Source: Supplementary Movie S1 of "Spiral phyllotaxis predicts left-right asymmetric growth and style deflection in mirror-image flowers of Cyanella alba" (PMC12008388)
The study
The authors study mirror-image flowers in the South African geophyte Cyanella alba subsp. flavescens. In open flowers of this species the style lies to the left or right of the flower's midline, and the pollinating anther lies on the opposite side. They ask what sets this handedness and which growth processes in the pistil produce it. The ovary is made of three carpels.

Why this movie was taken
It is part of the basic description of pistil development. Dissected flowers were kept in vitro and filmed by time-lapse microscopy in transmitted-light colour, with no fluorescent reporter; colours are those of the tissue. Two dissected flowers lie one above the other, each with its ovary towards the right and its style extending to the left in the first frame. The ovary of the upper one carries three dark marked spots, used to measure distances on its surface. No treatment, genotype difference or bud stage is stated for either flower. No clock or scale bar is visible in the frames supplied; frame interval and total duration are not given.

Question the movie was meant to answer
Do the position of the style and the size of the ovary change over time in dissected flowers, and if so, how?

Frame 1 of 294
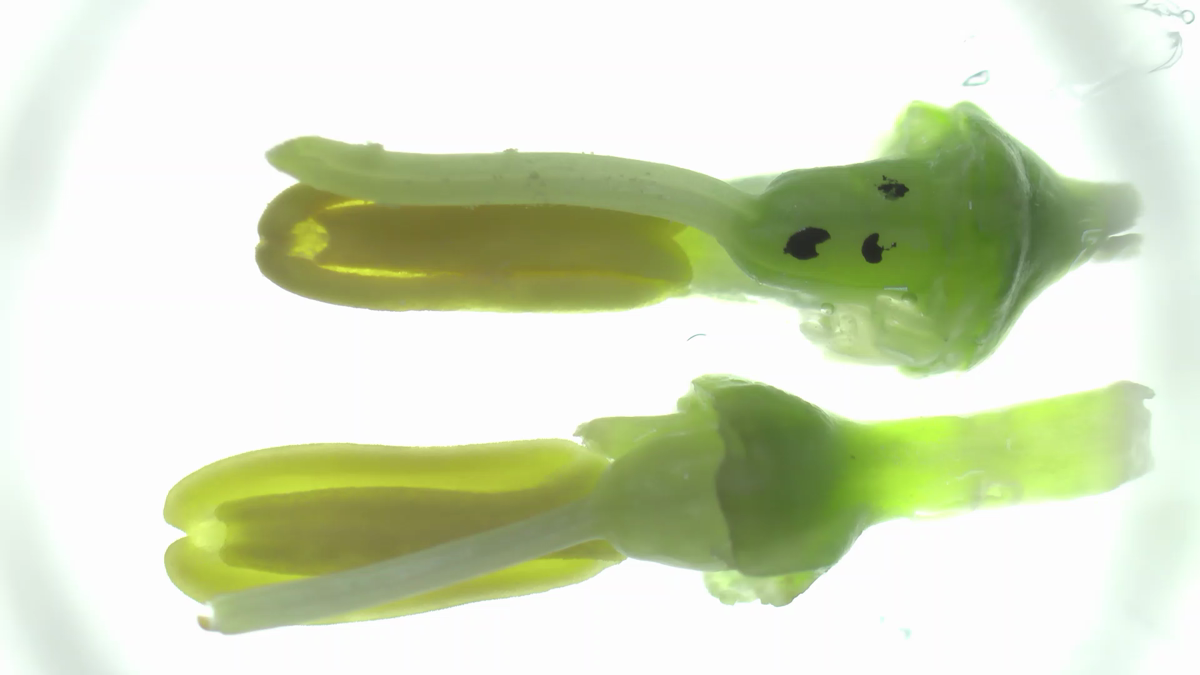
The pistil is a single mechanical unit: three fused carpels form the green ovary, and a slender, pale style rises from its apex, carrying the pollen-receiving end away from the base. Plant cells are cemented to their neighbours, so a style cannot slide to a new place. It must be bent by unequal cell expansion across its own width, or be carried by tilting or twisting of the ovary beneath it, as turgor stretches yielding walls. In the open flower, left or right placement opposite the pollinating anther probably helps pollen pass between mirror-image forms, as proposed for other such flowers.

The movie tests whether excised flowers still make these movements. The three spots on the upper ovary are surface landmarks: two lie roughly along its length and one is offset sideways, so their spacing can separate lengthening from widening, and their rotation could reveal twist.

At the start, one large yellow anther remains beside each pistil, with the perianth cut back to stubs around the ovary. The upper style curves near its base and then runs along one flank of its anther; the lower one crosses its anther obliquely to the opposite flank. Both are therefore already off-centre, seemingly to opposite sides, although viewing angle could contribute. One frame cannot show whether either is still growing.

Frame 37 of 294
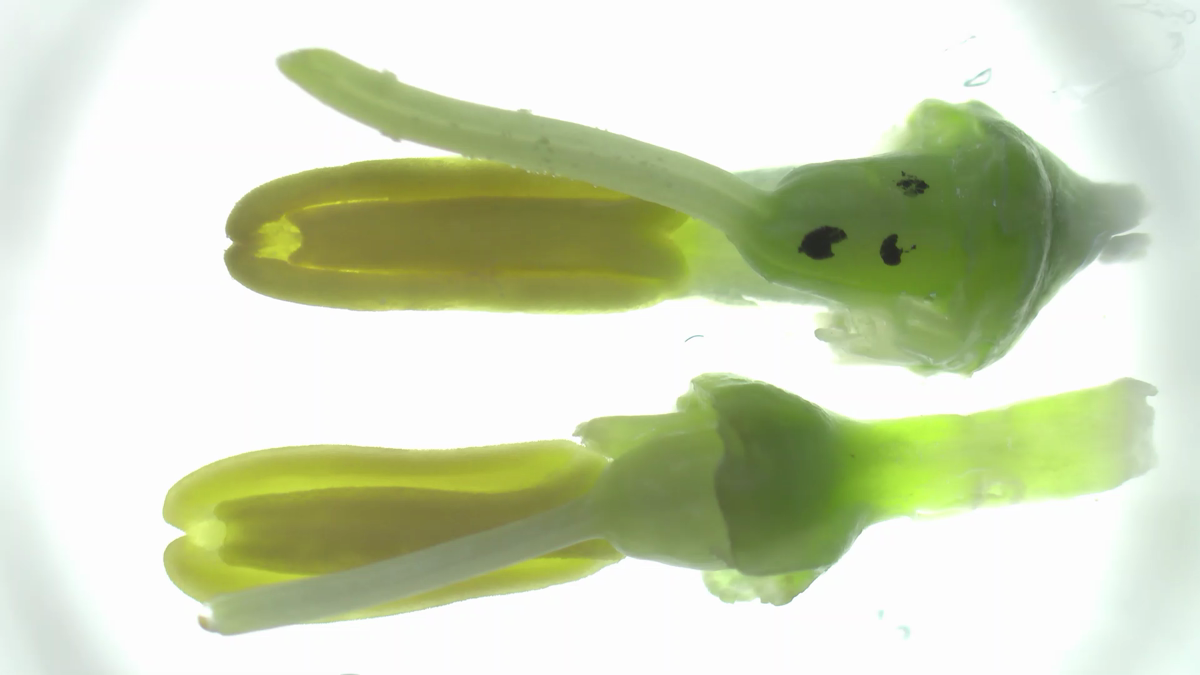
The upper pistil is expanding and actively deflecting its style. The style swings away from the anther by roughly 13 degrees distally and 7 near its base, slowly at first and then faster, so its distal half now stands clear of the anther. The bend in its proximal part has opened out, which points to the anther-facing flank lengthening more than the outer one. The outer flank itself lengthens by about 4 percent, so it is not shrinking through water loss. Unequal turgor-driven cell expansion would do this, probably helped by auxin, which loosens walls in other growing organs (PMC5979272), though neither is measured here. The gradual acceleration argues against a sudden elastic release.

The ovary enlarges too. Its lengthwise spots move about 5 percent apart, the sideways spot about 8 percent farther from their line, and the ovary's outline widens, which rolling alone would not do. Most of this comes before the style reaches full speed, so early water uptake or growth is probably organ-wide; the anther lengthens by about 6 percent as well. The whole ovary is carried basally together with the flower base.

The lower flower stays almost still, so stage drift cannot explain the swing; its style may already have finished moving.

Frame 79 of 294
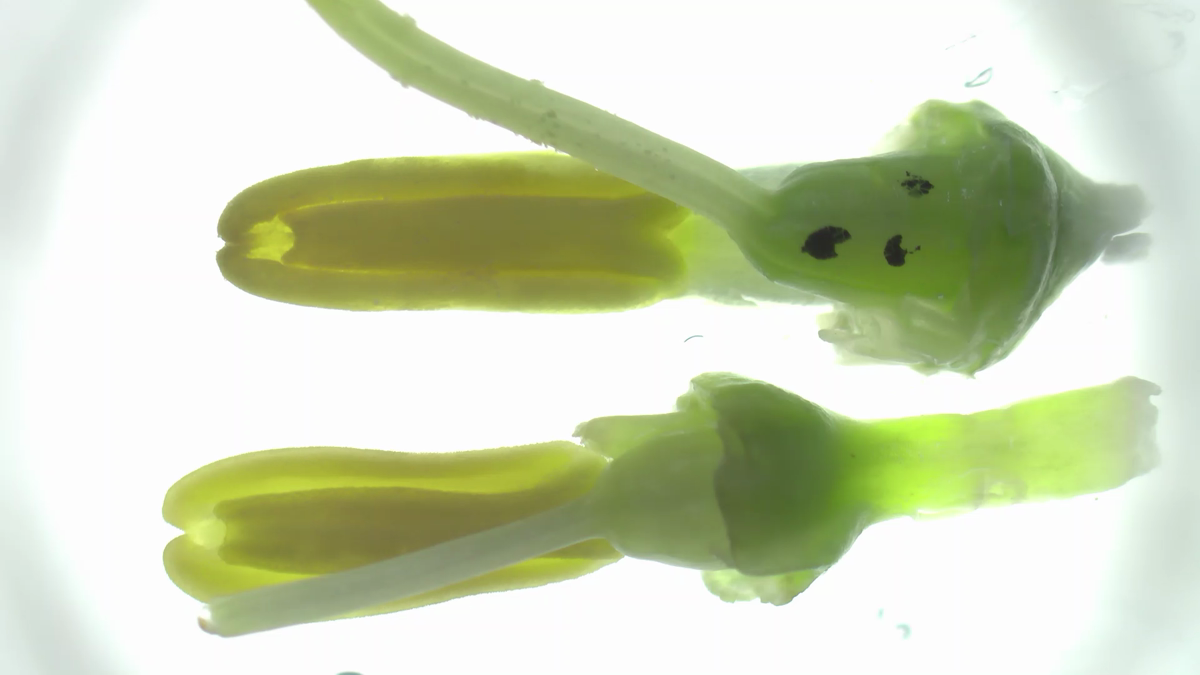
The upper style keeps swinging away from its anther, and most of the turning lies along the style itself. Surface bumps show its middle stretch rotating by roughly 11 degrees and its proximal stretch by only about 6, so bending is spread along the shaft rather than confined to a hinge at the ovary. The proximal half straightens as it swings, consistent with cells on its anther-facing flank expanding more than those opposite. Bumps on the outer flank also move apart by about 1 percent, so the style elongates while it bends. Movement slows toward the end, as would happen if the growth difference were fading, though the tip has left the field.

The ovary's expansion has nearly stopped: its spots spread by only about 1 percent, against 5 to 8 percent over the preceding interval, and they turn by half a degree at most. The style therefore bends on while the ovary hardly changes, which makes ovary swelling an unlikely motor for this phase. The spots' small basal shift is shared by the perianth stubs and flower base. The upper anther lengthens by about 2 percent in projection, whereas the lower style changes by less than a degree.

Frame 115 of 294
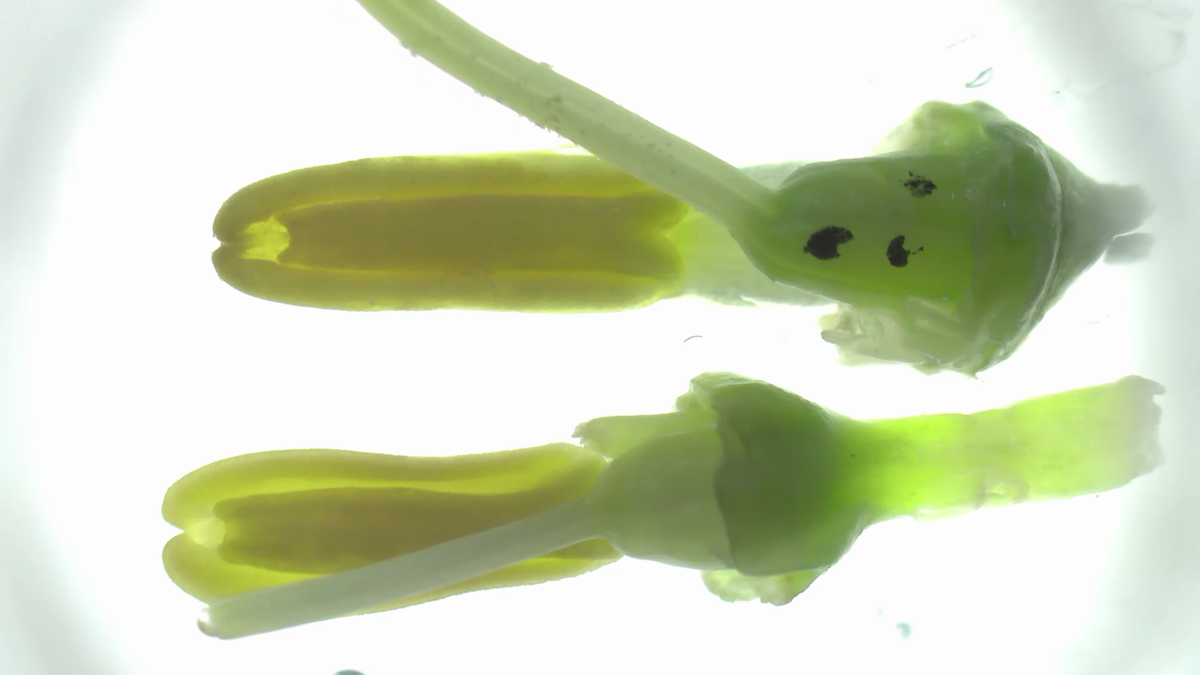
The upper style is still bending away from its anther, more slowly than before but at a steady pace. This tempers my earlier reading of a fading growth difference: some growth asymmetry persists. The middle stretch lies about 6 degrees further round and the proximal stretch about 4, so curvature is still accumulating along the shaft.

The bumps move 1 to 2 percent farther apart, so the style elongates slightly as it bends. A bend this small needs only about a 2 percent length difference between flanks. A shaft that is growing overall, but a little faster on the anther-facing side, could supply it; shrinkage by water loss on the outer flank is a less natural explanation while the shaft lengthens.

The ovary's spots spread by less than 1 percent and turn by about half a degree, too little to account for the style's turn. The upper anther extends by at most about 1 percent in projection. The lower style stays against its anther and shifts by only about half a degree.

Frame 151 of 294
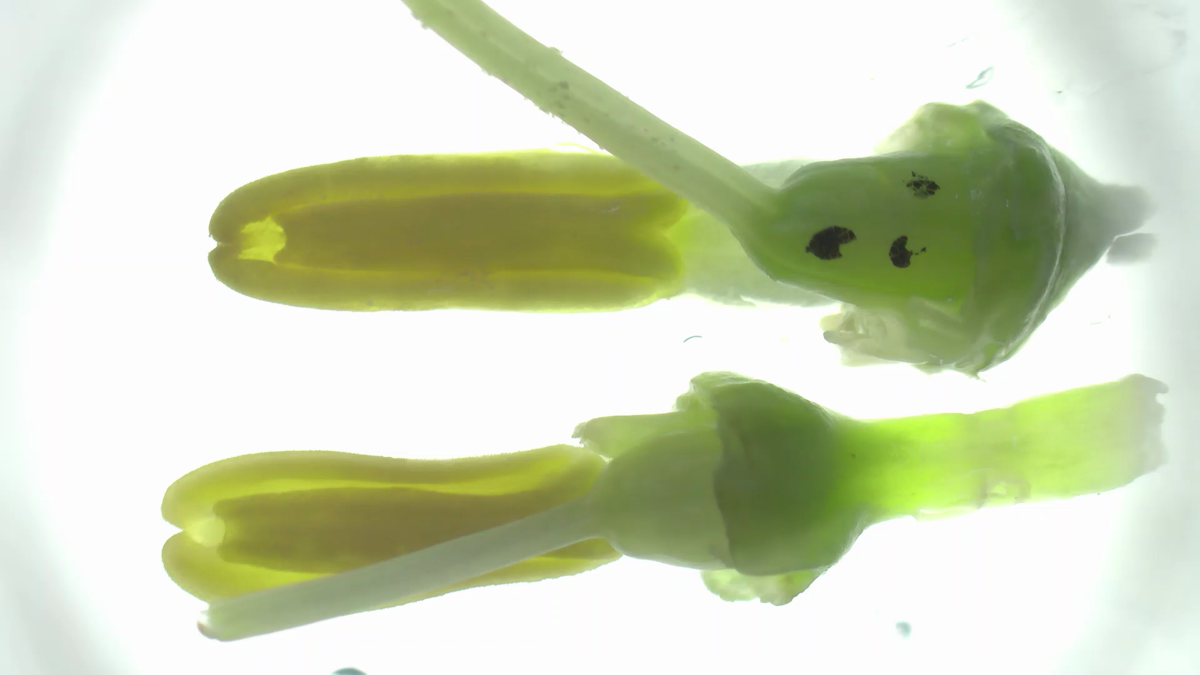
The upper style keeps bending away from its anther, only slightly more slowly than over the previous, equally long interval. The turn still grows along the shaft, from about 3 degrees near the base to a little over 5 in the visible distal part, much the same pattern as before. Differential expansion is therefore still spread through the style rather than retreating to a hinge at the ovary.

The movement stays gradual, with no sudden jump, and the style lengthens by about 1 percent at most. That again fits a small difference in growth between flanks; with so little elongation, water loss on the outer side is harder to exclude here.

The ovary's three spots spread by well under 1 percent and turn by less than half a degree, so neither ovary enlargement nor rotation is seen driving the swing. The upper anther extends by about 1 percent in projection. The lower style shifts outward by only about half a degree.

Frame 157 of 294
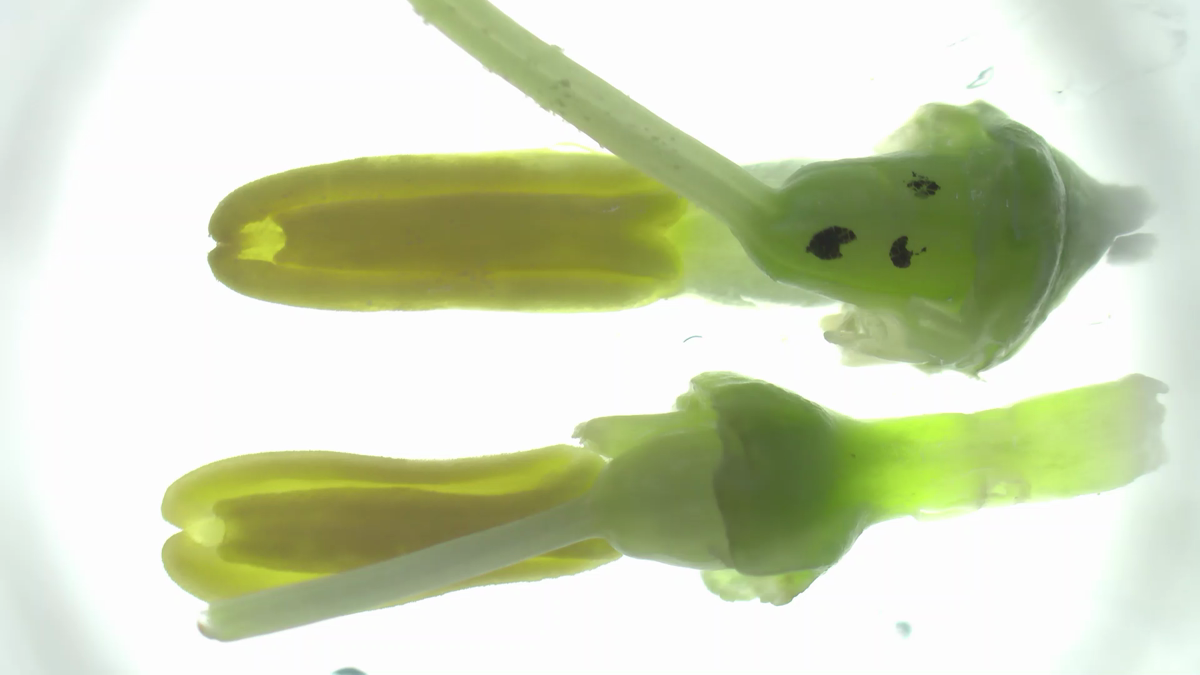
The upper style is still creeping away from its anther, by only about half a degree. The surface bumps on its middle stretch and the part at the edge of view shift slightly in the same outward direction as before. Over so few frames, that is about what the earlier slow rate would predict, so the growth difference between flanks probably persists weakly. The shift is too small to show whether the rate is still falling, or how the bending is shared along the shaft.

The ovary spots and style junction hold their places, so this residual movement again arises in the style, with no visible ovary enlargement or twist. The upper anther shows no measurable extension, and the lower flower is unchanged. Slight water loss on the style's outer flank remains an alternative to growth.

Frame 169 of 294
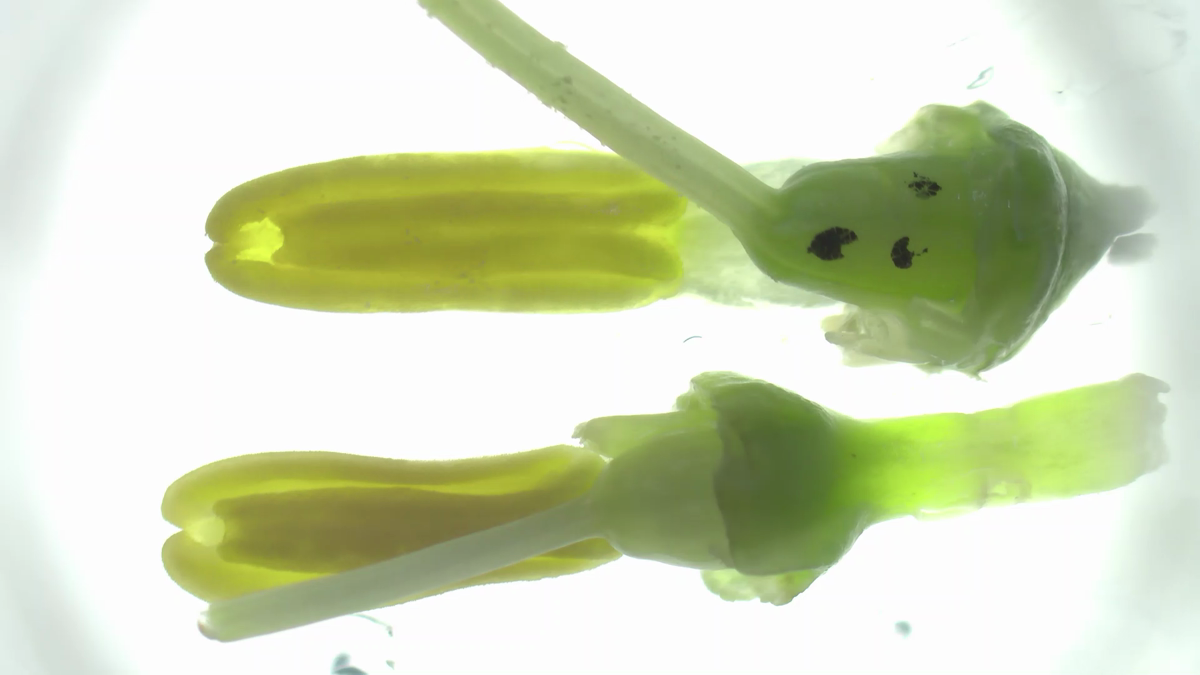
The upper anther turns translucent. Its dark interior brightens along the whole length, exposing the paler partition between pollen sacs; most of this happens in the first half of the interval. The neighbouring lower anther stays opaque, so lighting is not the cause. Liquid probably replaced air in the tissue or pollen sacs, reducing light scattering. The fluid could have come from the medium through the tip opening or a wound, or from the anther's own cells. Loss of pollen could also lighten it, but no pollen is seen leaving. A lengthening of at most 1 percent in projection would fit slight swelling, but lies near measurement error.

The style does not respond abruptly to this: it creeps outward by roughly another degree, about the recent slow rate, so its bending appears independent of the anther's change. Weak unequal expansion between flanks remains the likeliest driver. The ovary spots keep their spacing, showing no enlargement, and the lower style remains still.

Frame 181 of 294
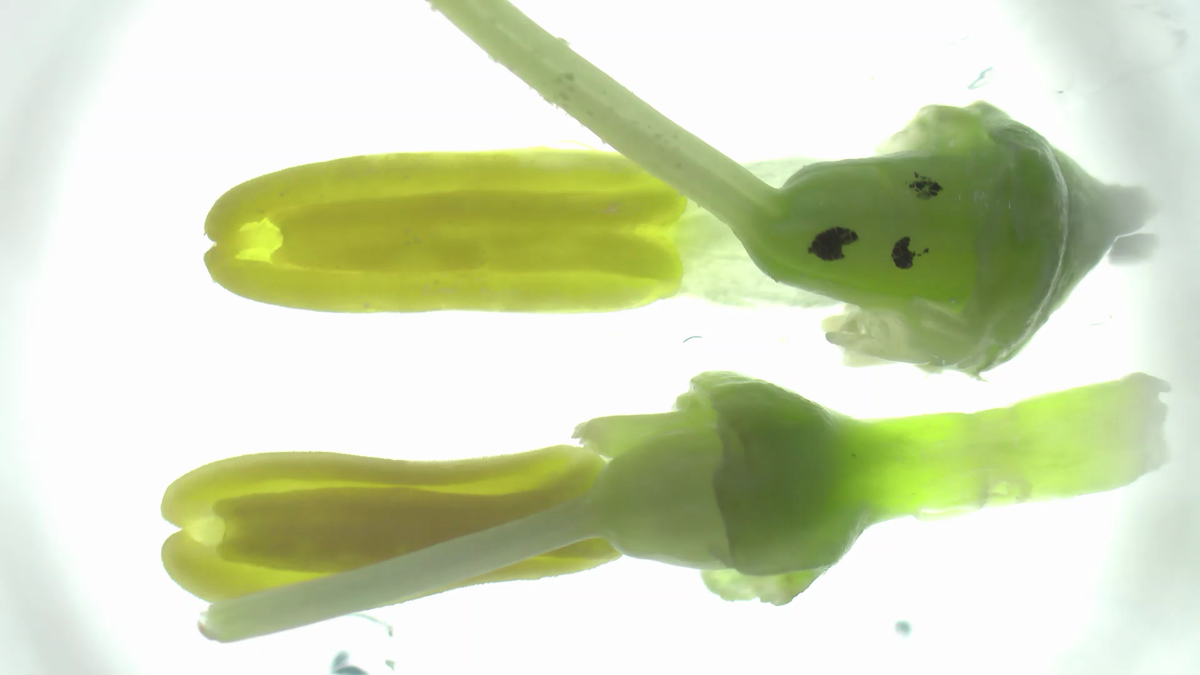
The upper anther keeps clearing, but more gradually than in its first wave. Its two central dark bands pale further and contrast less with the partition between them, while a darker patch with a fairly distinct basal edge persists midway along one pollen sac. Such patchiness suggests that fluid is still spreading through the anther unevenly, perhaps around clumped pollen or trapped air, though the movie cannot tell these apart. The anther's outline and length barely change, so the earlier hint of swelling gains no support. The lower anther remains much more opaque.

The upper style creeps outward by about another degree, much as over the previous, equally long interval. A weak growth difference between its flanks therefore probably persists and is not plainly fading now, with uneven water loss still possible. The bend is again confined to the style: the ovary spots keep their spacing and orientation, showing neither enlargement nor twist. The lower style does not move.

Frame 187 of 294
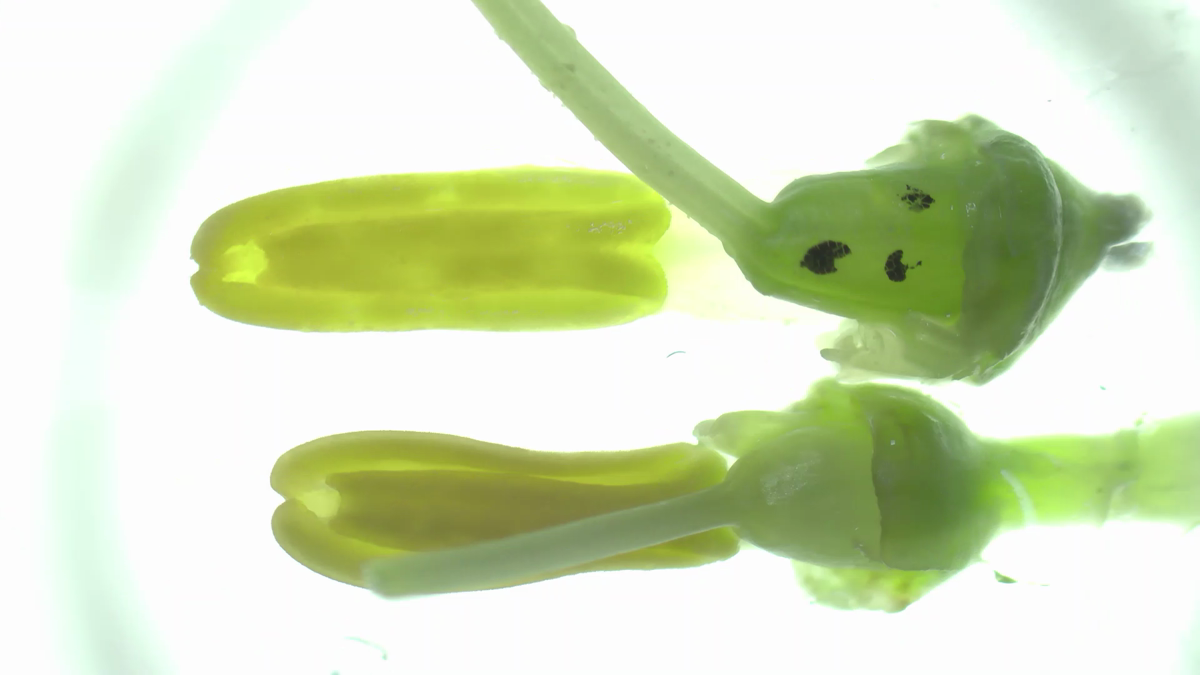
The upper style has gained a new curve along its shaft, but the scene was evidently disturbed and filming may have paused, so this need not be rapid growth. The lower flower jumps basally by about one-quarter of its anther's length and turns slightly as a unit, revealing a different view of its ovary. Its style's apparent shortening is therefore probably a change of viewing angle.

The upper style, nearly straight before, turns outward by roughly 7 to 9 degrees along its visible middle and distal shaft, against only about 2 beside the ovary. At the same step its middle stretch is about 4 percent longer and the ovary's spots stand about 1 percent farther apart lengthwise and 2 to 3 percent sideways, while the upper anther keeps its length, so magnification did not change. Bending, style elongation and ovary spread all moving on together fit growth during an unrecorded pause better than a push, which would not lengthen a style. A change of viewing angle could account for some of it, and altered turgor after new medium remains possible.

The ovary spots do not rotate by more than about half a degree. The upper anther stays clear.

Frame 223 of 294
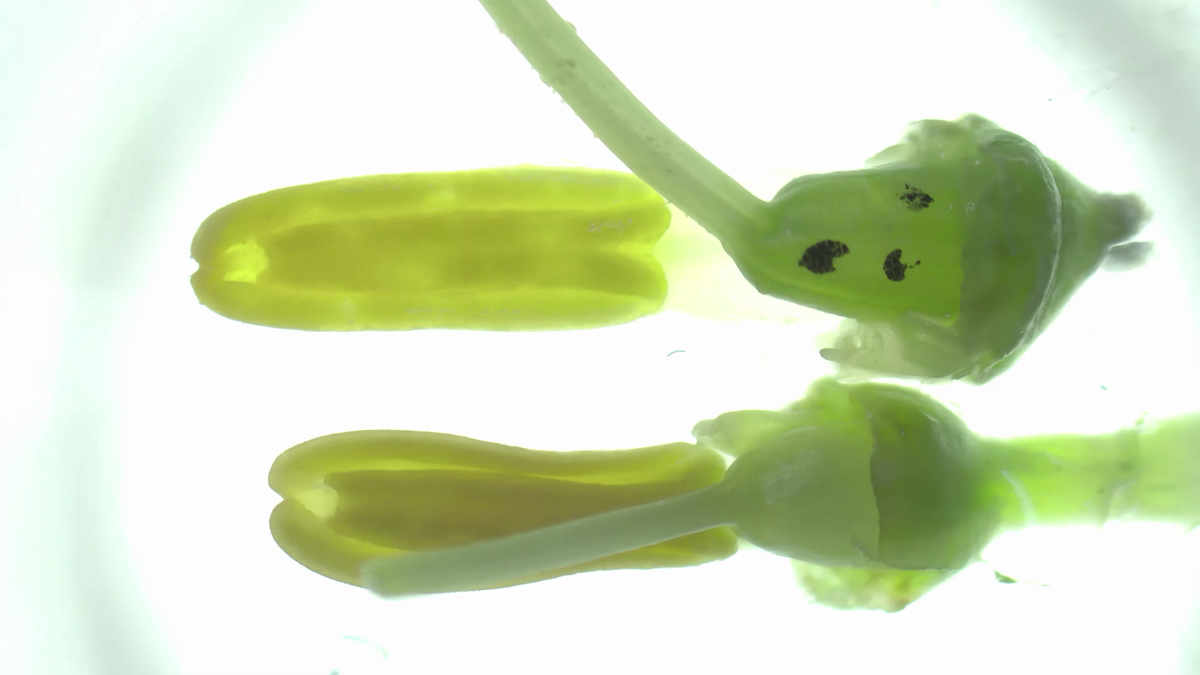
The upper style has slowed markedly but is still bending. It keeps the curve it had after the disturbance and turns outward by about 1 degree in its middle stretch and nearly 2 at its visible distal end, against about half a degree at the base. Before the disturbance it turned about 1 degree in a third as many frames, so if the frame interval is unchanged, the growth difference between its flanks has fallen to about half or less of its earlier strength. The cells may be losing wall extensibility as they mature, or running short of water or sugar after excision; neither is measured.

The new curve does not spring back, which argues against a brief elastic push. Growth during a filming gap, or a lasting turgor change, fits better, though a push that left the style resting in a new position remains possible.

The ovary spots keep their spacing and orientation within about half a percent, so there is no clear enlargement or twist here. The upper anther's clearing has stalled, its darker patch persisting. The lower style and ovary hold their new pose within about measurement error.

